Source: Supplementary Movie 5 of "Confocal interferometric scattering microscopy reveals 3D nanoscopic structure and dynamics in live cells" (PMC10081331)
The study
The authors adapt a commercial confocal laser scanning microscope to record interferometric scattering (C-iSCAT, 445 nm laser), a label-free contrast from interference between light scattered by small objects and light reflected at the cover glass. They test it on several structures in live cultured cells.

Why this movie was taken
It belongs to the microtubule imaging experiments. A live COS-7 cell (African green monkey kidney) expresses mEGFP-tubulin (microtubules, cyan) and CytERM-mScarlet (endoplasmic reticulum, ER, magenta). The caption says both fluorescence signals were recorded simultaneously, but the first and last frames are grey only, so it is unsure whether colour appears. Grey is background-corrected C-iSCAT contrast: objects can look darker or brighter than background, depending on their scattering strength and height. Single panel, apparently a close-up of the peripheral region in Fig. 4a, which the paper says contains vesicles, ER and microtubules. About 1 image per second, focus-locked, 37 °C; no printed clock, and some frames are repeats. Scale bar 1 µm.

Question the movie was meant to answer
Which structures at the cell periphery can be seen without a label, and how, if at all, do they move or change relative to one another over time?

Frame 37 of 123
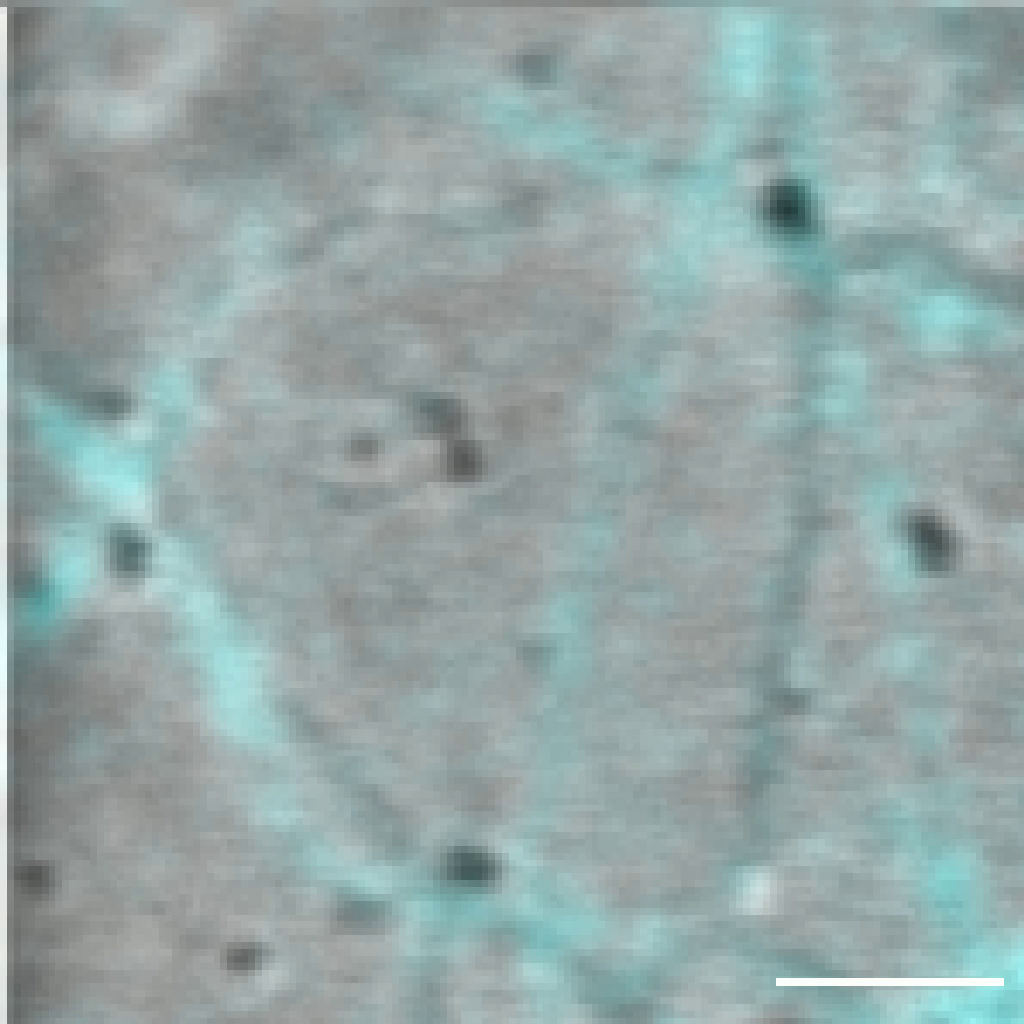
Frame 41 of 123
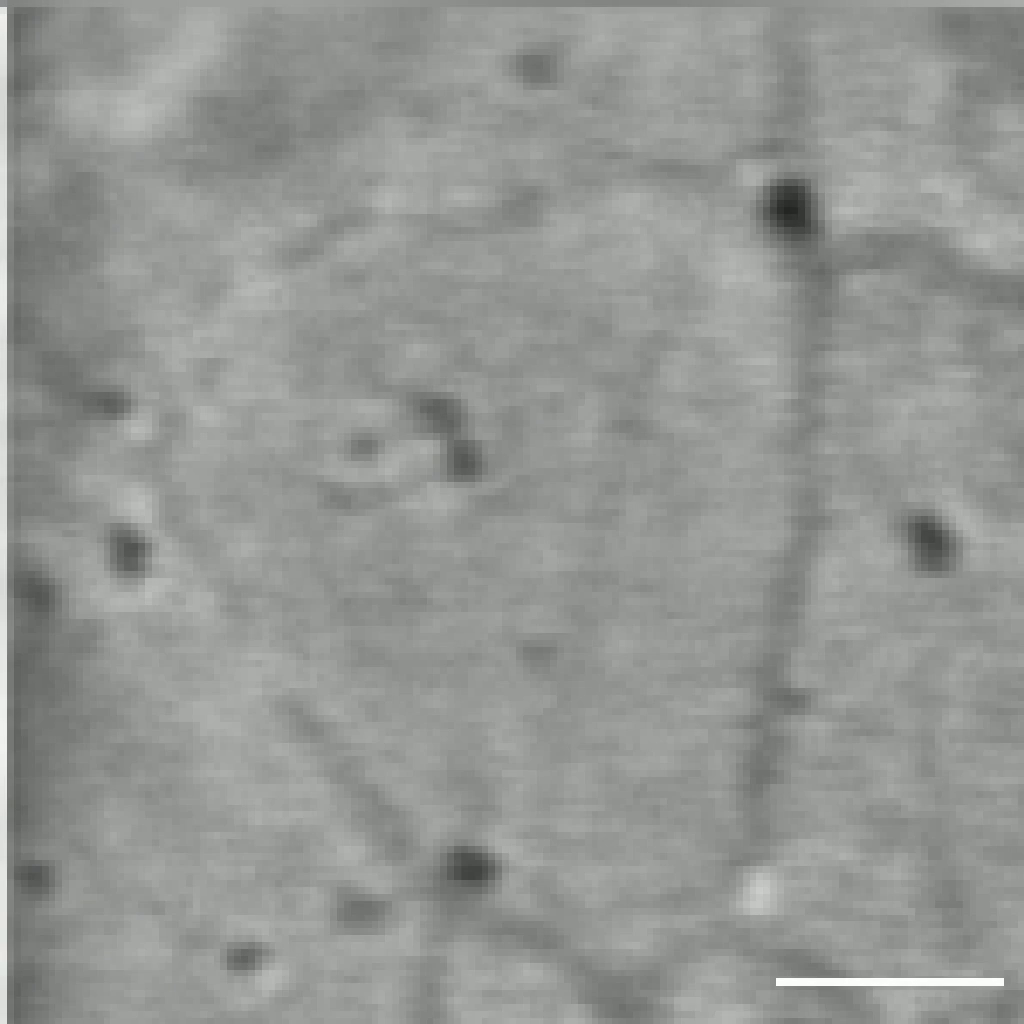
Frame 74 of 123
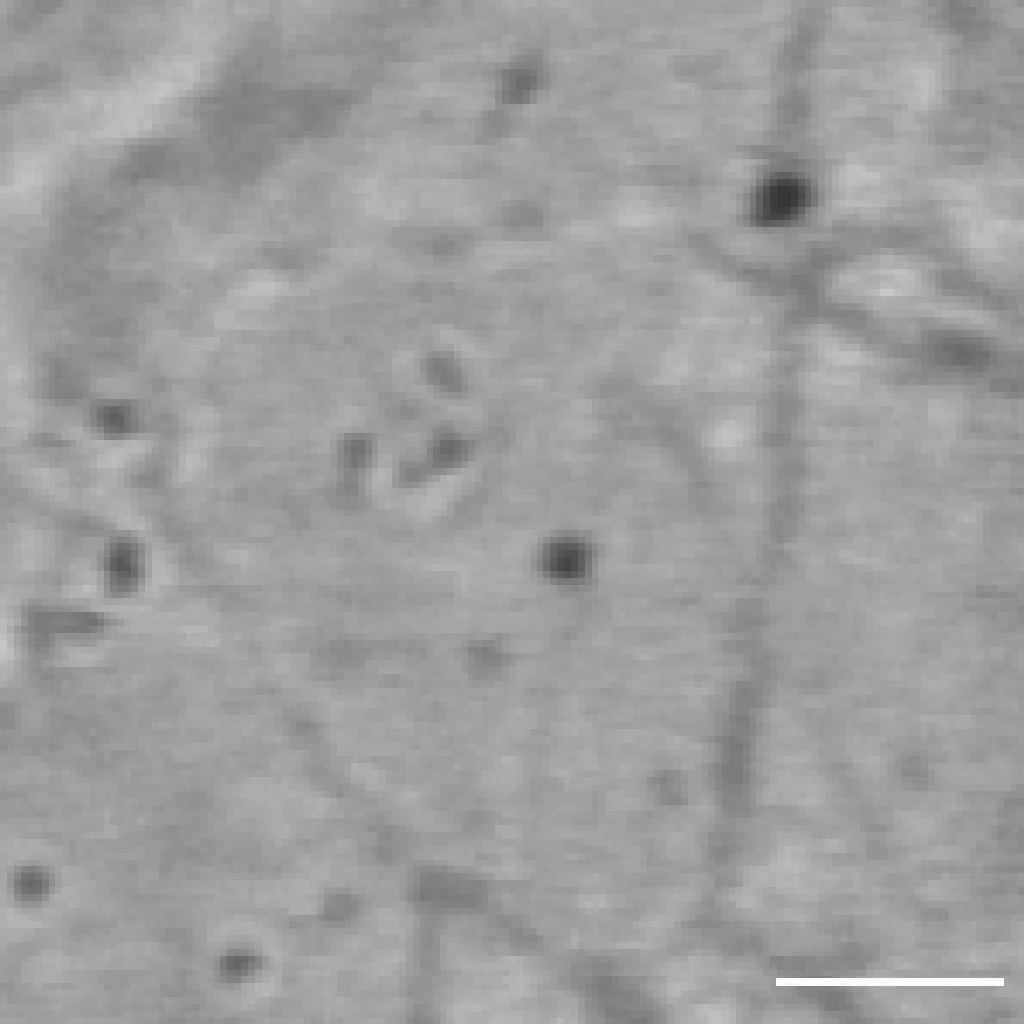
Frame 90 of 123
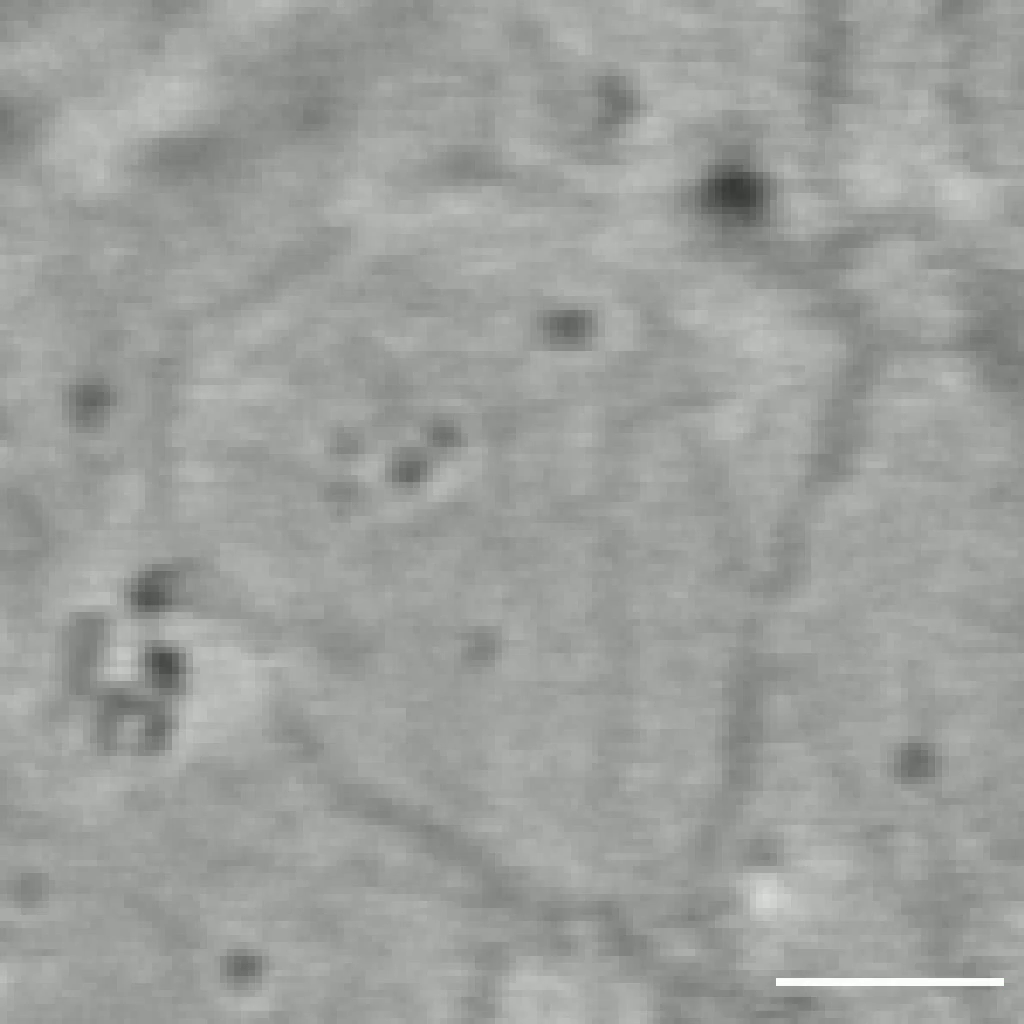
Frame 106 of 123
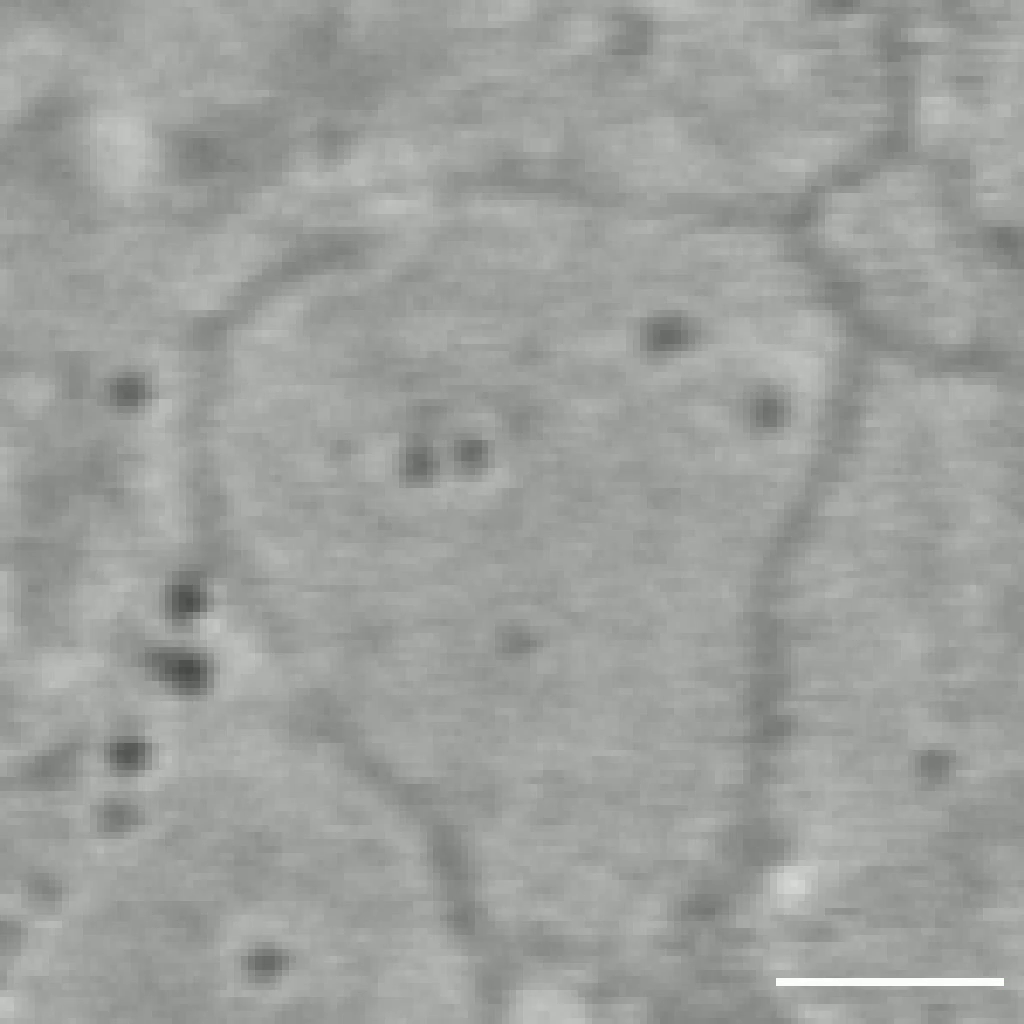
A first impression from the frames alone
A second ER-like side strand appears with a dark swelling along it just after a vesicle reaches the junction: possible vesicle-led tubule extension. At the start only one curved branch leaves the long tubule here. The right-hand vesicle approaches the junction by frame 70. At frame 74 a new strand leads outward from the junction to a dark swelling about 0.4 µm farther out than the vesicle was at frame 70. By frame 77 the swelling is gone from the strand seen here, but a second side branch remains and is still traceable in later frames. The notes recorded the new strand and the vanished vesicle separately. One explanation joins them: the vesicle contacted the ER, reversed, and drew out a tubule that then attached. Hitchhiking of ER on moving endosomes is known. That this strand is ER, and that the swelling is the same vesicle, are inferences.

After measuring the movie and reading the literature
New tubule grows toward junction, not vesicle-led
In one event in one cell, a new membrane-like strand is seen first on the far side and reaches the junction about a second later, so the vesicle last seen near the junction probably did not pull it out.

The first reader saw a second ER-like branch with a dark swelling appear after a vesicle reached a junction, and proposed that the vesicle reversed and pulled out the tubule. The branch and swelling are real. The proposed cause does not fit the order of events, in the one event available. No fluorescence was shown during it, so the identities of strand and swelling are untested.

Frames 67 to 123 are distinct images; all colour belongs to the single time-0 image held in frames 1 to 66. The wider-field Movie 4 is the same recording, so it shows what lies beyond the close-up but is not a repeat.

Along the new branch's path there is no continuous line in frames 66 to 71. At frame 72 the outer part is dark and the part next to the junction is at background. At frame 73 the whole path is dark, well beyond parallel control paths, and it then persists. Movie 4 shows a segment from a node on the right, its tip about 0.65 µm short of the junction, then attachment one frame later. A vesicle drawing a tubule away from the junction should leave membrane between itself and the junction; at frame 72 that stretch is empty.

The direction rests on that one frame. None of 23 later frames has as large a difference between outer and inner parts, but in 2 of 23 the inner part is as faint, so a transient fade is unlikely rather than impossible.

The swelling matches the vesicle poorly. The vesicle had contrast about -47 at frame 70, and no separate spot of that strength is near the junction at 71. The spot on the strand has -19, -19, -31 and -16, and barely moves. Contrast varies with height, so identity is not excluded. The vesicle may have coincided with the junction body, left quickly or defocused.

The best account is ordinary ER tubule extension followed by attachment. Line contrast and junction behaviour are ER-like, and a tubulin track ran roughly parallel at time 0, though 0.15 to 0.2 µm to one side. Mechanism is inference. A tubule entering focus or splitting from the upper branch is the main rival.

The paper already reports tubule extension along microtubules and new ER segments. Its Fig. 4h contains this double branch without comment; the supplement passages found do not mention it. Organelle-assisted ER remodelling is described in print. The only remaining lead is a strand left of the junction at frames 74 and 75 reaching the transported vesicle, and a tubule was already near there.

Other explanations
1. Vesicle draws a tubule rightward from the junction (first reader), about 8%. For: the vesicle disappears at frame 71 and a spot appears 0.5 µm to its right at 72. Against: in frame 72 the strand lies between spot and right node, while the span between spot and junction is at background; the spot has less than half the vesicle's contrast and then barely moves. Identity of spot and vesicle is untested.
2. Existing tubule, or one side of the upper branch, splits off or enters focus, about 20%. For: contrast depends on height, and the strands converge at the right. Against: it becomes visible from the right first and stays.
3. Strand is a microtubule, about 4%. Against: the paper gives about 2% contrast for microtubules and 12% for ER; the strand is comparable to the neighbouring ER branch and forms a lasting bent junction.
4. Scan or splice artefact, under 2%: it lasts many distinct frames. Both exports come from one recording, so Movie 4 excludes only export errors.
5. Vesicle fate, unresolved. The junction body's integrated contrast rose from -198 to -263 between frames 70 and 71, as coincidence or merging would give, but it was already -265 at frame 66 with the vesicle separate. A fast exit (new spot at (221,449) in Movie 4 frame 6, about 2 µm away) or defocus is also possible.

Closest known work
Nearest opened: PMC10081331, the source (relevant passages). Same: label-free ER tubule extension along microtubules and new segment formation. Differs: another cell; this strand is displayed in Fig. 4h but not discussed. Left as new: only the frame-by-frame order of one unremarked event.
PMC8355327 (passages opened): says late endosomes, lysosomes and mitochondria facilitate ER remodelling, and describes motors and tip attachment complexes. Differs: analyses established tubules.
PMC7090928 (abstract only): ER tubules extended by motors or microtubule tips; a study of motor-independent remodelling.
PMC11318672 (abstract only): mitochondria hitchhike on tubular ER; a different organelle.
PMC8732269 (keyword check only): nothing on this event in the passages found.
Direct papers on endosome-led ER hitchhiking are known from memory but were not retrieved, so not checked.

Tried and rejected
Vesicle merging with the junction body by integrated contrast: inconclusive, frame 66 has the same value. Tracing the vesicle in the wider field: candidates exist but cannot be linked at about 1 frame/s. Tubulin and CytERM images to identify the strand: a single time-0 image, so they cannot. Vesicle-tipped extension in Movie 7: looked at by eye only. Test of whether frame 72's gap is ordinary fluctuation: not as a difference (0 of 23), but inner faintness alone recurs in 2 of 23.

